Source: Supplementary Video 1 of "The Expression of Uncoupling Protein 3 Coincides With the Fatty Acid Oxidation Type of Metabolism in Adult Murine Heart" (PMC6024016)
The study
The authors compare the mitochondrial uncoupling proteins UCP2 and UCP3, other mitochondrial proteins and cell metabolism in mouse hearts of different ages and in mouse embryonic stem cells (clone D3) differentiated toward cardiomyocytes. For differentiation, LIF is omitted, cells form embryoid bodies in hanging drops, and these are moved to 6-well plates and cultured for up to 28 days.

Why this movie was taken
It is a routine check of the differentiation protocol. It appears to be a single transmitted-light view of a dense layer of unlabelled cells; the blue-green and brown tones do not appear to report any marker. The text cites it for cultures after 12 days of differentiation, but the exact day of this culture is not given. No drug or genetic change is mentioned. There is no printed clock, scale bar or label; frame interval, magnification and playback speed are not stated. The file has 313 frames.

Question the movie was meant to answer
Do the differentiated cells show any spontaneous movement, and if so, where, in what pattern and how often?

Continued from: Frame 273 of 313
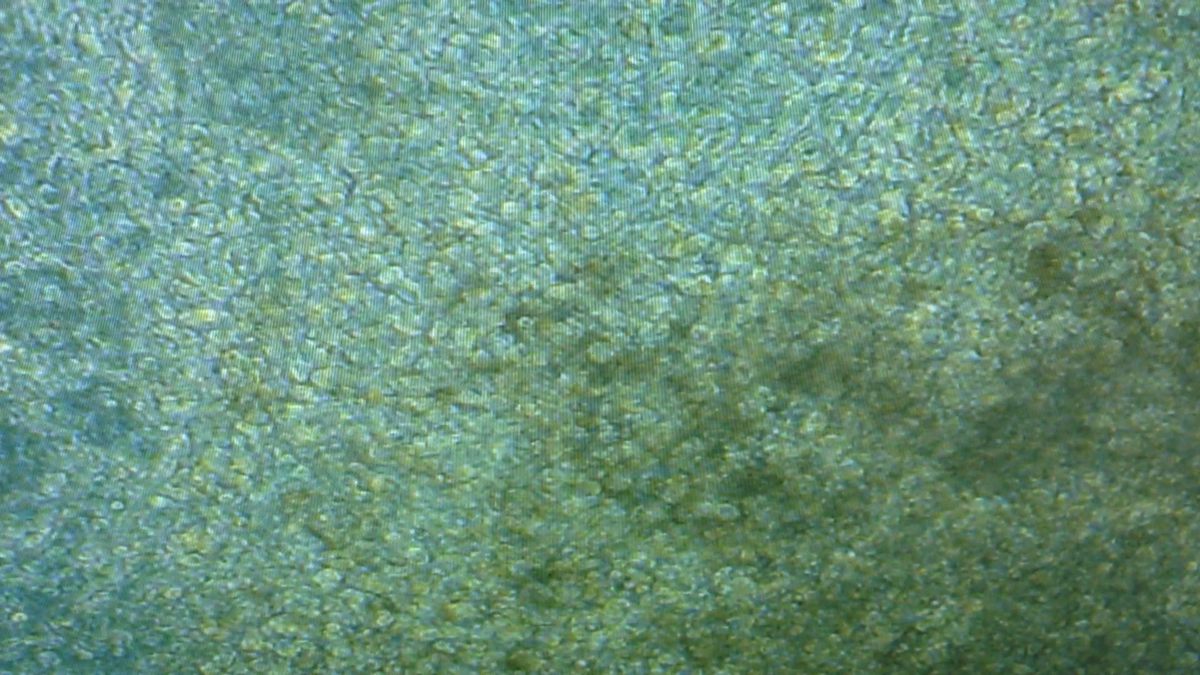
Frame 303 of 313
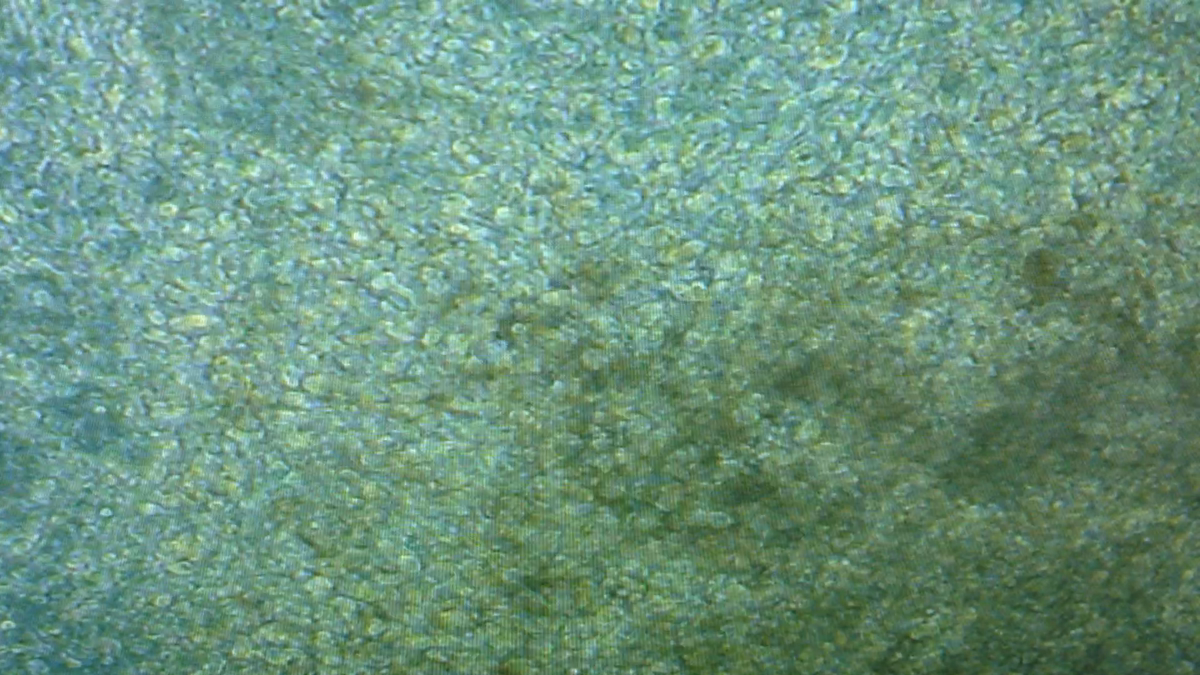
The tissue contracts three times, at frames 277 and 278, 287 to 289, and 301 and 302, and has recoiled by 303. The beats are about 10 and 13 frames apart. Since the picture refreshes only every two or three frames, that difference is probably sampling, and the underlying cycle stays near 12 frames.

At 278 the thinner sheet is drawn up and toward the dense centre. At 287 to 289 the upward pull dominates, with the upper dense centre moving toward the sheet, and a smaller pull toward the centre follows at 291. At 301 and 302 only the pull toward the centre is caught. The dark body hardly moves, which favours local contraction pulling on stable attachments, with calcium cleared between beats.

The elongated cell and a nearby rounded cell travel with the sheet and return to the same places. A slow shift shared by the whole field between 298 and 303 is drift.

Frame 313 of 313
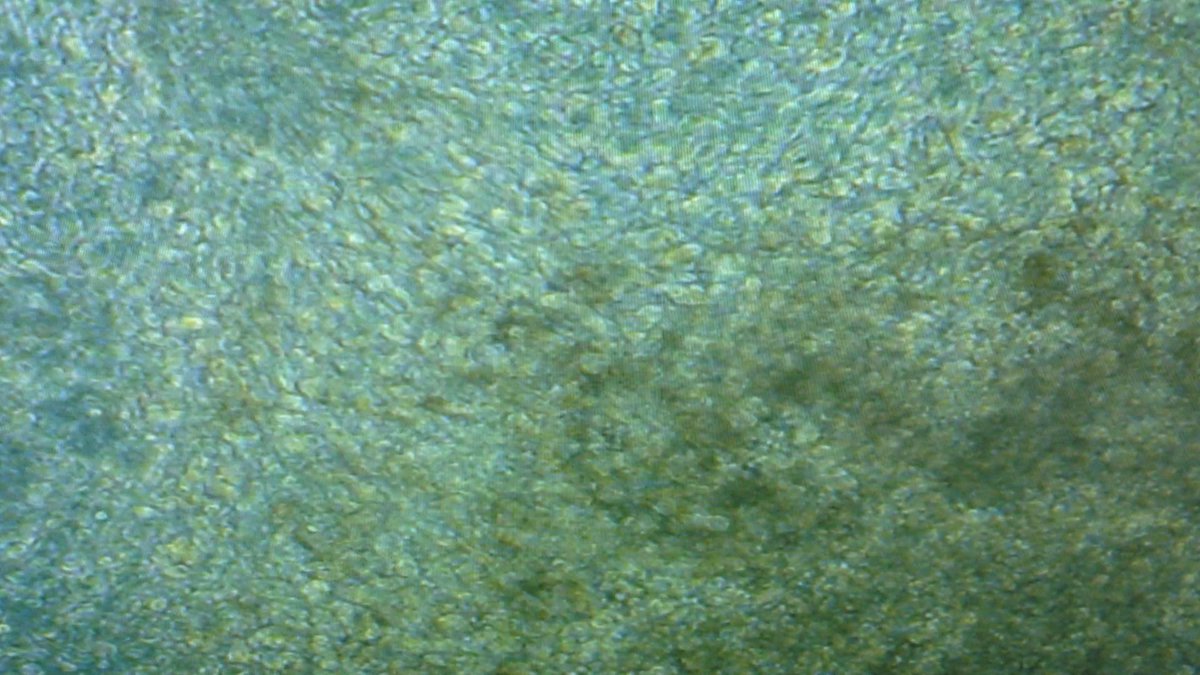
The tissue rests, contracts once more and is recoiling as the movie ends. The thinner sheet creeps slowly away from the dense centre up to frame 309. Cells in the lower sheet blur at 310 as the next contraction begins, and at 311 and 312 the whole sheet is drawn toward its upper edge while the upper dense centre moves toward it. At 313 the lower sheet is already home. Cells in the upper sheet look streaked because they are still moving back, not because they are stretched. The dark body hardly moves, which again favours local shortening.

The change at 310 shows first in the lower sheet, but at the start of the beat at 95 the upper sheet blurs more. That order is therefore not a reliable sign of a spreading impulse and may come from uneven refresh of a filmed screen.

This beat follows the one at 301 by about 10 frames, with none skipped. Overall, the tissue makes 27 brief, local contractions about 12 frames apart in a stable network, probably driven by cardiomyocytes. The movie gives no rate in seconds and does not identify the pacing cells.

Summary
Differentiating embryonic stem cells form a crowded, connected sheet with a dense, probably multilayered centre. The tissue beats throughout the movie. Cells are pulled out of place and recoil 27 times, centred near frames 1, 14, 25, 37, 49, 62, 73, 86, 96, 109, 120, 133, 144, 157, 168, 180, 193, 204, 217, 229, 241, 254, 266, 278, 288, 301 and 312. Each excursion lasts about two to five frames. The first is already under way at frame 1 and the last is recoiling at 313. Cells keep their neighbours, so there is no sign of migration; a slow offset shared by the whole field is drift.

In mouse stem-cell-derived cardiomyocytes, spontaneous beating depends on L-type calcium channels and sodium-calcium exchange, and is tuned by the HCN current and calcium release from the reticulum (PMC6042741). Here the quick recoil, followed by slower settling, fits calcium clearance plus elastic pull from stretched neighbours, but neither calcium nor sarcomeres were seen. Calcium pumping and myosin cycling both consume ATP. In that other work, depolarising the mitochondria could stop the beating, so rhythm and mitochondrial state are linked; this movie does not test that link.

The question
Yes, the cells move spontaneously, and they do so regularly. Contractions come every 12 frames on average, with gaps of about 10 to 13 and no skipped beat. The variation is no larger than expected from a picture that seems to refresh every 2.6 frames. Movement is strongest in the thinner sheet, at roughly a quarter of a cell width, and in the facing parts of the dense centre, which move toward the sheet. The dark body beyond the centre moves about a fifth as far, which rules out a simple dish shift. Good comparisons are frames 94, 97 and 98, or 201, 204 and 207. Without a frame interval, no rate in seconds is possible. Synchrony in both regions suggests one coupled network, probably of cardiomyocytes, though identity was not tested.

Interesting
First, the beat has two steps. Where both are caught, at 12 to 15, 35 to 39, 59 to 63, 166 to 170, 227 to 231 and 264 to 267, the sheet is drawn toward its upper edge first and toward the dense centre second. The reverse order was not seen. Two contractile groups may be activated in sequence, or one may pull along a fixed path. I am confident of the order, not the cause. Fast direct-camera recording with calcium or voltage imaging would decide, with gap-junction block to test coupling.

Second, the rhythm is steady enough to suggest a single dominant pacemaker, or several locked together by coupling. Confidence in the regularity is high; which cells pace is unknown. Voltage mapping with HCN or sodium-calcium exchange block would test this.

Third, one elongated cell in the thinner sheet is carried along in beat after beat and changes outline, but its length does not clearly shorten. It is probably pulled through stable attachments, although contraction or tilting is possible. Calcium imaging with later troponin staining of the same cell would separate these.

